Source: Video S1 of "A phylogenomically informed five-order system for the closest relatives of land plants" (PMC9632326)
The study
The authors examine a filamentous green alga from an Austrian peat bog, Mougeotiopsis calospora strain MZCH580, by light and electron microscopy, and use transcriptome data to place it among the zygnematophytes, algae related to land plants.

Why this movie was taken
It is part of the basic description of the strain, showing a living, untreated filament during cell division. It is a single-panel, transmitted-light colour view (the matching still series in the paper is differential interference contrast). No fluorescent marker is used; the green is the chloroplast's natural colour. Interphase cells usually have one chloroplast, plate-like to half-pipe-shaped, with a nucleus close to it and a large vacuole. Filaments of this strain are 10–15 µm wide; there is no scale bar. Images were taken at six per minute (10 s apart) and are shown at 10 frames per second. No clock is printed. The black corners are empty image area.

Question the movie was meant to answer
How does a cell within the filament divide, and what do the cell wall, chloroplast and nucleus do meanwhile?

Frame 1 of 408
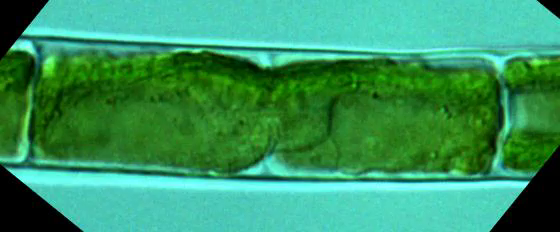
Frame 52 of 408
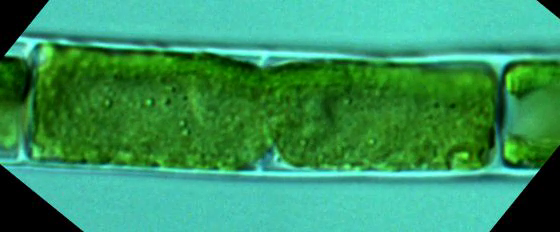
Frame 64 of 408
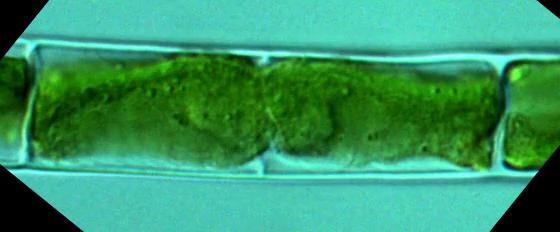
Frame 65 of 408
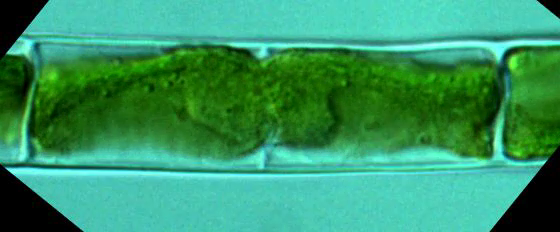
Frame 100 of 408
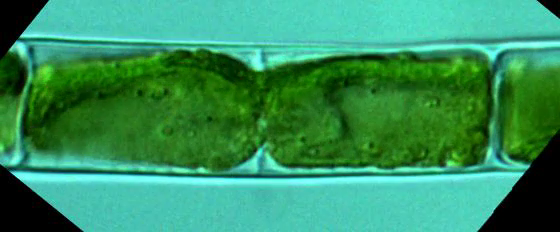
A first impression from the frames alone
Rounded features beside the division plane appear to move outward toward the middle of each daughter half, possibly daughter nuclei recentring. Seen: the right half's curved margin lies roughly a quarter of the half-length from the septum early on (frames 1-65). It is nearer two-fifths at frames 127-156, and an oval body sits close to the middle of that half at frame 338. In the left half, a rounded outline near frames 64-94, a ring with a spot near 175-187 and a ring near 338 also lie progressively farther from the septum. These distances are rough estimates from the contact sheets. Earlier notes treated each body separately and did not describe a paired drift. Inference: daughter nuclei may travel from the division plane to the centres of the new cells while the septum is still closing, and the right-hand plastid fold may be where a nucleus presses on the plastid. Plastid rolling could also move a fold, and the successive features may not be the same object.

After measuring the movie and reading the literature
Daughter nuclei move away from the new wall
In both filmed divisions of this alga, nucleus-like bodies in the two daughter halves move away from the new cross wall before it has closed, as the authors already point out in their movie legend.

The tests that would settle this, a DNA stain and inhibitors, cannot be run on these files. What can be tested is whether the outlines move, whether the whole plastid moves with them, and whether it repeats.

They move. Outlines beside the new cross wall shift outward in 4 of 4 daughter halves from 2 of 2 filmed divisions, three of them well tracked. In Video S1 the left outline goes from 59 to 83 px from the septum over frames 1-81; the right margin goes from 46 px (frame 40) to 82 px (frame 94). Later a ring with a central spot moves from about 85-90 px to 135 px on the left, and a round body lies near 110 px on the right, in halves about 235-240 px long (by eye). In Video S2 the left outline goes from 69 to about 82 px at every tracker setting; the right goes from 46 to 71 px at softer settings but only 47 to 54 at the stiffest.

Some results speak against a simple reading. The S1 right margin first moves 12 px inward, slips back a little at frames 94-110, turns into a wedge and vanishes. It may be a plastid or vacuole edge rather than the nucleus itself. Texture near the nucleus moves outward relative to the far plastid in all six row-band tests, but only four exclude zero. Recentring is too strong for all halves: both S1 bodies finish near the middle, while S2 left stops at about two-fifths of its half and S2 right was not measured at the end.

The best explanation is movement of daughter nuclei during furrowing, alongside plastid rolling. The late S1 bodies look like the nucleus and nucleolus in Figure 1. That the early margins belong to the same objects is inferred, and the driving force is untested.

None of this is new. The Video S1 legend says "Note the rotating chloroplasts and the migrating nuclei", and Figure 1F appears to show stills of this cell with the displaced margin and body. Figure 1G, Figure S1 and the combined PDF add no more on migration. Postmitotic nuclear migration in Mougeotia is named in the title of a 1987 paper cited by the source itself and by a Spirogyra genome study that I opened; I have not read the 1987 paper. What is left is rough distances in two cells.

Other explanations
1) Plastid rolling carrying a fold (about 7% as sole cause). For: the plastid visibly rotates, and the S1 right margin reverses and changes shape. Against: nuclear-zone texture moves relative to the distal plastid (4 of 6 tests), and late bodies are round with a central spot.
2) Plastid or vacuole edge retreating after pinching: a real possibility for the early S1 right margin by itself (about 25%; wedge at frames 122-133), but cannot account for the ring with a spot.
3) Septum or stage drift (<1%): distances are septum-relative and halves move oppositely.
4) Focus jumps (<2%): listed at frames 65, 93, 102, 212, 239, 323, 407; displacement is gradual between them.

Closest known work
PMC9632326 (opened; the source): same movie and same statement that nuclei migrate; it gives no distances. Left as new: only rough numbers for 4 halves of 2 cells.
PMC13519894 (opened; Spirogyra pratensis genome): notes hybrid phragmoplast-plus-furrow cytokinesis in Spirogyra and Mougeotia and cites Pickett-Heaps & Wetherbee 1987, whose title includes "postmitotic nuclear migration" in Mougeotia. The source paper cites the same work as reference 13. The 1987 paper was not found in the search and not read.

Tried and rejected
First S1 ridge tracker ran to the end wall, replaced by a bounded one. Automatic right end-wall detection jumped between two walls. Phase-correlation drift gave at most about 4 px but may underestimate texture motion, so flow was used instead. S2 right tracking depends on the smoothness setting, so its 46 to 71 px is given low weight. My earlier by-eye S2 values (right 55 to 90 px, left 65 to 100 px) were too generous on the right and are withdrawn. Two-phase movement as a general behaviour rejected: 1 of 4 halves.

